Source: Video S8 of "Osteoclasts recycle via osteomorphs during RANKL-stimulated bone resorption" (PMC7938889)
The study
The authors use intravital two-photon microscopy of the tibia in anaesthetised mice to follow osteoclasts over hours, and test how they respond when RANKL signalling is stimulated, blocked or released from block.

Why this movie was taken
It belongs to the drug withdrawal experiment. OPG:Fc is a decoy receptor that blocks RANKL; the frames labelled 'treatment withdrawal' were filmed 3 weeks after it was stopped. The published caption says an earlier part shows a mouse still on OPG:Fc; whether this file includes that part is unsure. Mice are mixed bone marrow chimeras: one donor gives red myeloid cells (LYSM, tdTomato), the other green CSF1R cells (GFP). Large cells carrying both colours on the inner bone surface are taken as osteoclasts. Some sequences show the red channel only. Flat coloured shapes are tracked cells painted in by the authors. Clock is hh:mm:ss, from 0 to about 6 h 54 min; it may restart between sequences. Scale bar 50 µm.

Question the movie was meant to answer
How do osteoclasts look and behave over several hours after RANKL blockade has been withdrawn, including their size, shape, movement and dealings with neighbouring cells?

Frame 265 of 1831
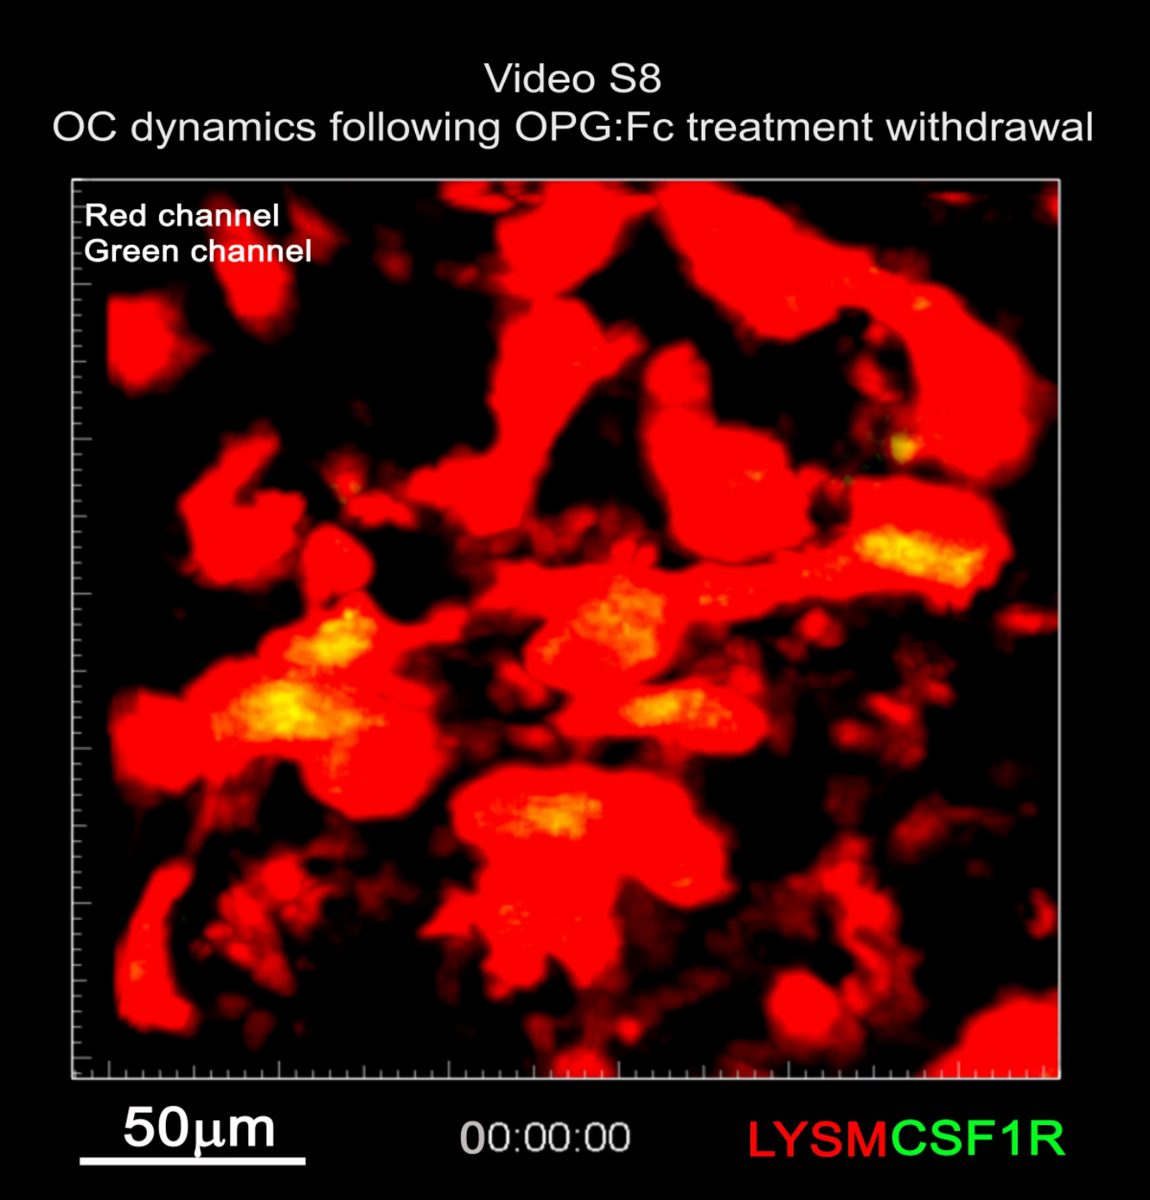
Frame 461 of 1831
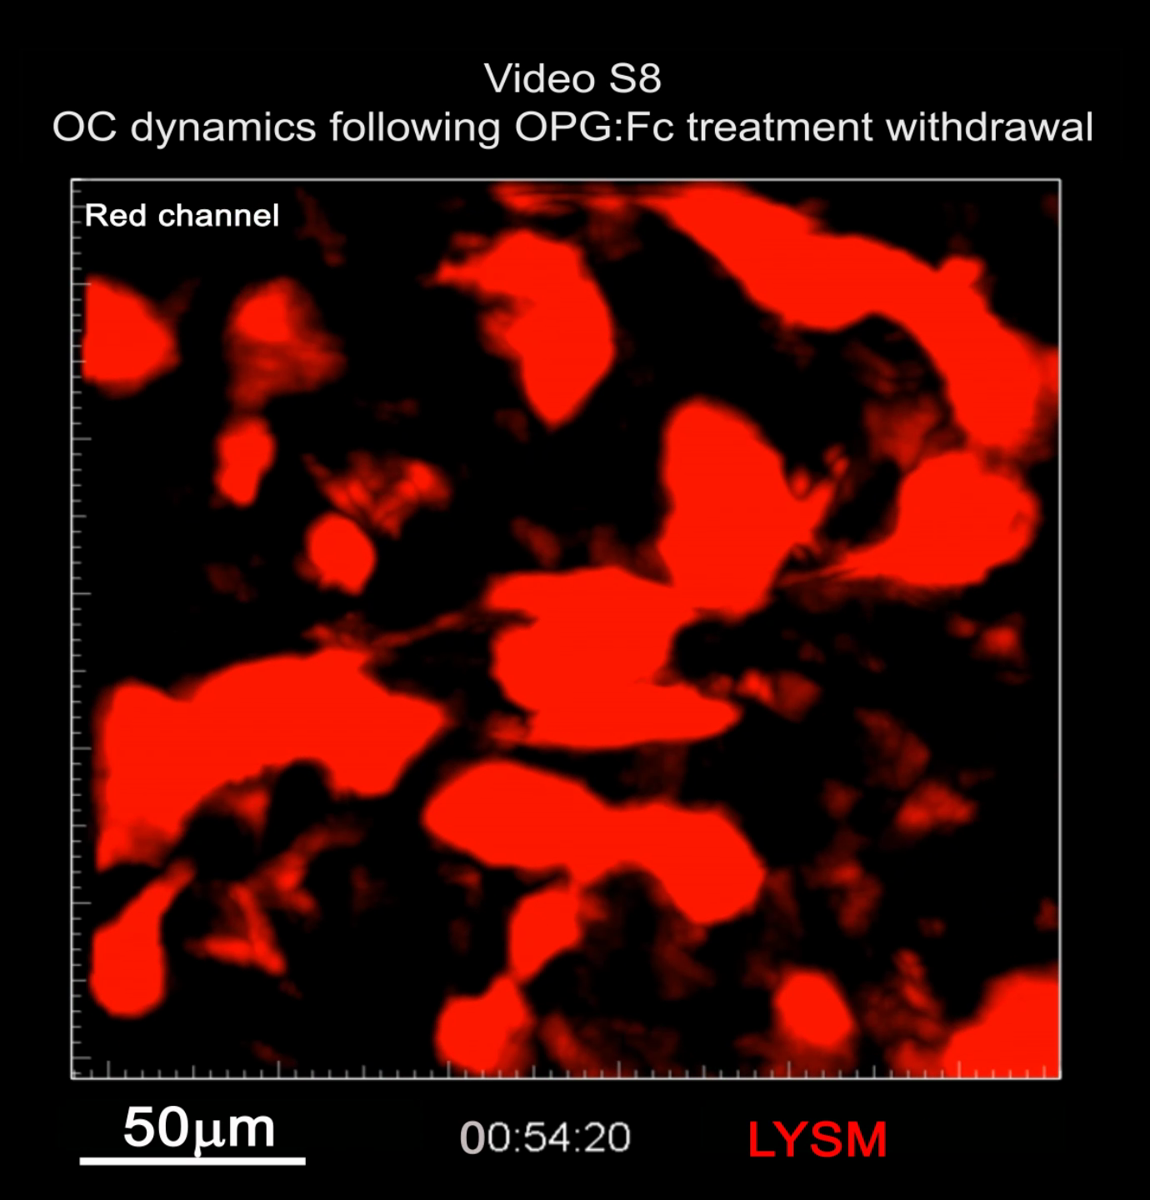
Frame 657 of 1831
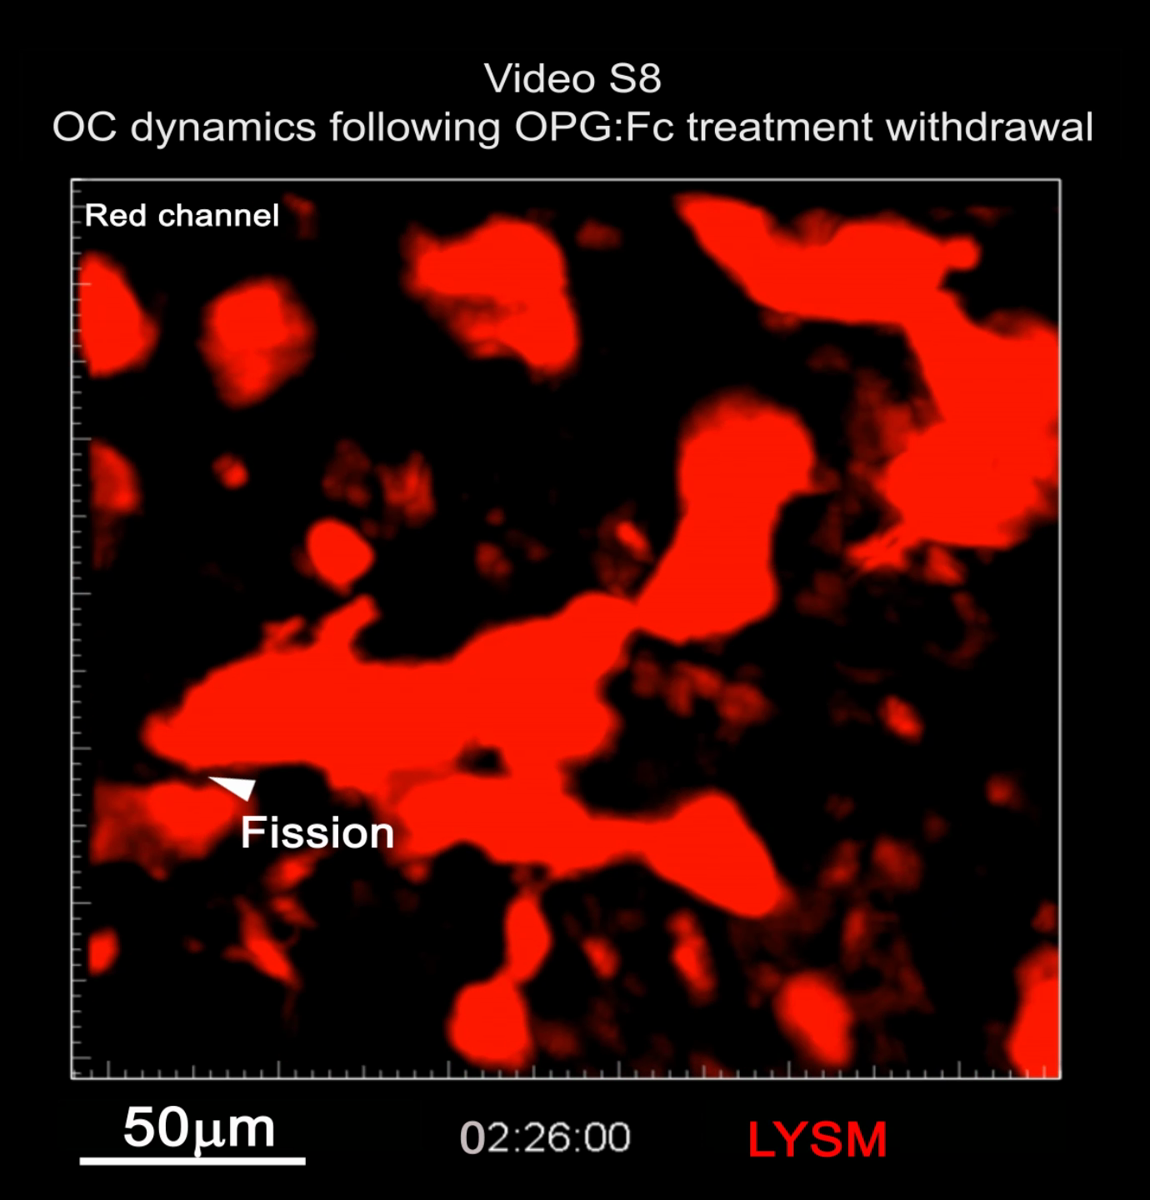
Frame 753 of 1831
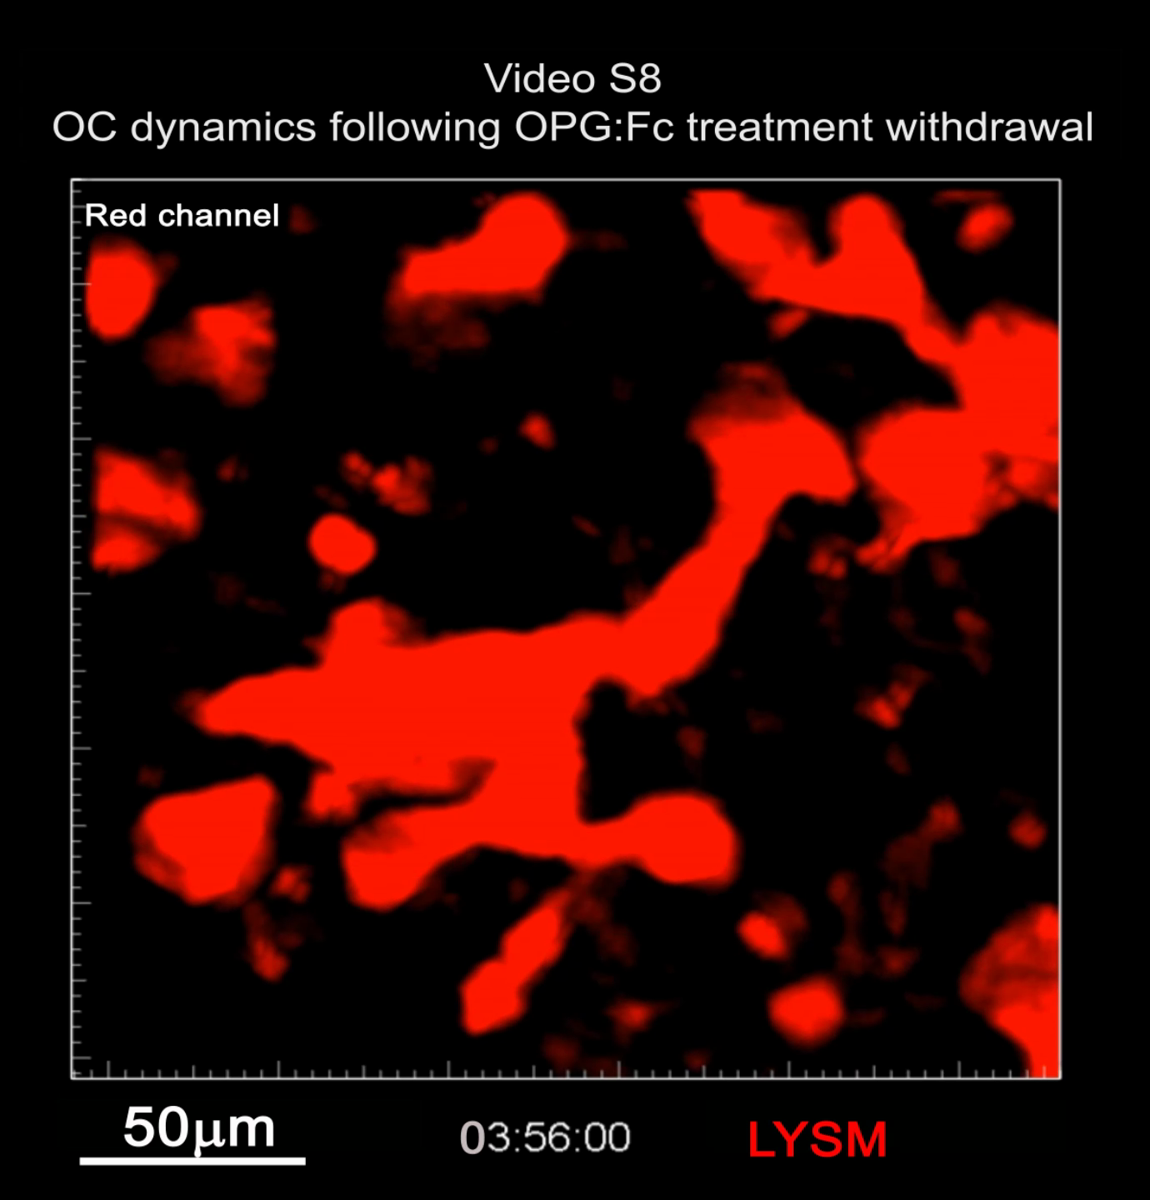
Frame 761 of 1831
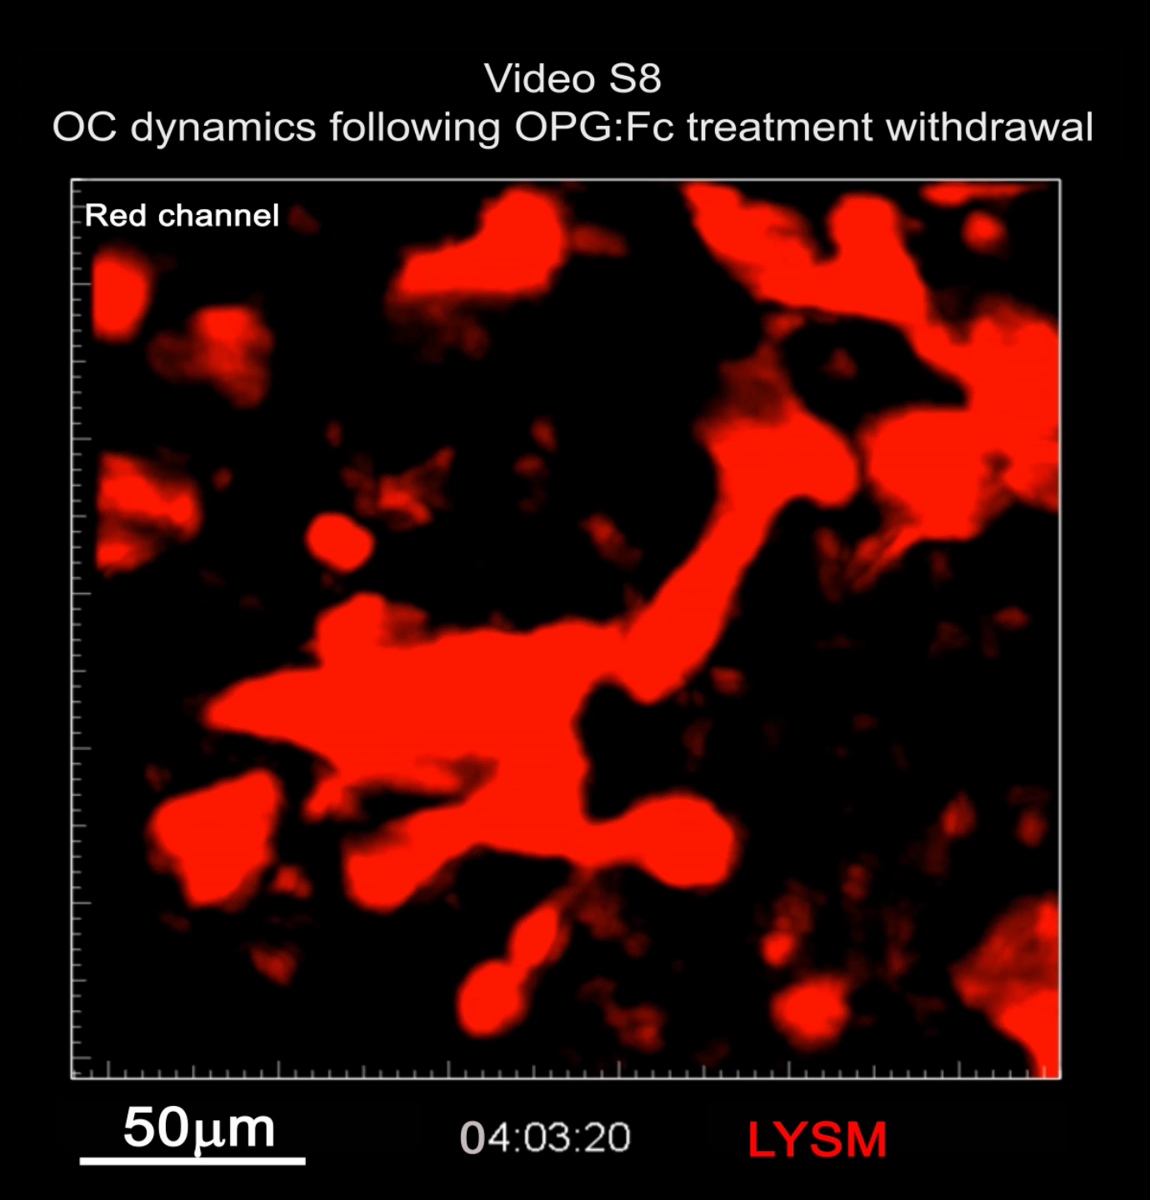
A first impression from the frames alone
A GFP-rich body joined to the long osteoclast for hours leaves with its GFP, and the host stays almost GFP-free. Seen: the distant body already carries a bright GFP patch at time zero, while the long osteoclast shows only a tiny spot. Replay frames show them joined by a broad neck from about 1:22 to 1:50 until the split near 6:00. At the end the rounded body is among the brightest GFP structures, but the long osteoclast is almost wholly tdTomato with a faint patch near the top edge. This is a second test of mixing, separate from the upper osteoclast discussed in the notes. Established: soluble GFP should spread through an open cytoplasmic bridge. Inference: the marked recycling may be adhesion, a very restricted pore, or a union in which contents stay compartmentalised.

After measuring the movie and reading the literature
GFP stays one-sided after a marked osteoclast fusion
In one pair of cells in living mouse bone, a green-labelled body that the authors count as fused with a red osteoclast for hours leaves still bright green while the red cell shows little green, but the saturated, thresholded display cannot tell contact from true fusion.

The decisive tests cannot be run here: there is no unclipped green during the union, no z-slice of this pair and no photoactivation. What follows concerns one pair of cells.

When osteoclasts fuse, soluble contents should mix. At time zero the far end of the central osteoclast carries bright GFP while the long upper osteoclast is almost purely red (mean displayed green 63 versus 2.5). The authors mark this end's pinching off and joining to the long cell as Recycling 1. A neck is present by about 1:22 and a boundary reappears at about 5:29. Labels carried through the replay follow the body into the bright end lobe without a jump in area. At the end, comparing pixels at equal distance from the edge, 99% of the lobe and 13% of the long cell exceed the green cutoff. The core observation therefore holds, 1 of 1.

Several results limit it. Displayed green in the long cell rose in that same bin (1.3 to 11.6), although overall green brightened and part of the cell had left the field. Figure 4E-F shows both partners also joined to the central cell from about 4:25 to 4:48. Even at time zero, the bridge within one painted cell is nearly green-free, and in Video S2 green appears mainly in thick cores without any marked fusion. One-sided green is therefore not proof of separate cytoplasm.

Other movies disagree. Video S4 repeats the inequality in a single z-slice after plotted fusion (0% versus 55% of saturated red). Video S3 goes the other way: its fused mass ends with green in all three parts. Thus 1 of 5 movies repeats, 1 of 5 opposes, 2 cannot be tested and 1 is a control.

I favour contact or overlap scored as fusion for this pair (about 50%), then hidden mixing or renewed GFP (35%), a restricted union (10%) and identity error (5%). The weights are judgement; the mechanism is untested.

The paper tracks this event and shows its two-colour end points, and Figure 5 gives static withdrawal images, but I found no discussion of GFP distribution. It acknowledges saturation and turns to in vitro imaging without a content marker. Jansen et al. saw linked compartments split and re-fuse in vitro. What remains new is only the one-sided GFP across a marked in vivo union.

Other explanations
(1) Threshold or depth hides real mixing, or GFP was renewed afterwards: about 35%. FOR: thresholds and deconvolution in Methods; green is confined to thick parts, including S2 (2-3% of pixels near the edge, 53-82% in the core); host green rose in one bin; S3 is green throughout. AGAINST: matched pixels in S8 still differ 99% versus 13%, and the 30-45 px bin 100% versus 0%. Depth is not matched.
(2) Restricted pore, or GFP held in place within a real union: about 10%. FOR: green-poor bridge (mean 7.2 in the matched bin) beside a green body (73.4) in one accepted cell; linked compartments in Jansen 2012. AGAINST: the neck looks broad and no continuity is shown.
(3) Identity error: about 5%. FOR: complex merges and a fragment left at the right edge. AGAINST: area-continuous tracking.
Bleaching is not the main cause because displayed green increased.

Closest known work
Nearest paper opened: PMC3349023 Jansen 2012 (passages): in vitro osteoclast compartments linked by thin bridges split and re-fuse. Same: reversible union. Differs: in vitro and no cytoplasmic colour test in the passages read. What is left as new is only the one-sided GFP across a marked in vivo union.
PMC7938889 (source, opened): same event; no content-mixing analysis found.
Abstract only: PMC6033910 (Cre colour-switch fusion reporter, a better content test); PMC7554939 (fusion modes and actin links); PMC2722729 (localised mRNA in fly muscle, not soluble GFP).

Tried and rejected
Absolute GFP change over time: only two green time points and changed brightness. Search for an interior membrane: red is clipped. First S2 thickness test missed the green core; redone on the component holding the core, which also includes neighbours, and it shows green mainly in thick parts, which weakens the mixing argument. S3 frames scored as two-colour by pixel counts at 2801-3137 proved to be yellow process tracings, so they are no mixing test. S7 and S5: not testable. Six literature searches found no direct report; weak evidence of absence.

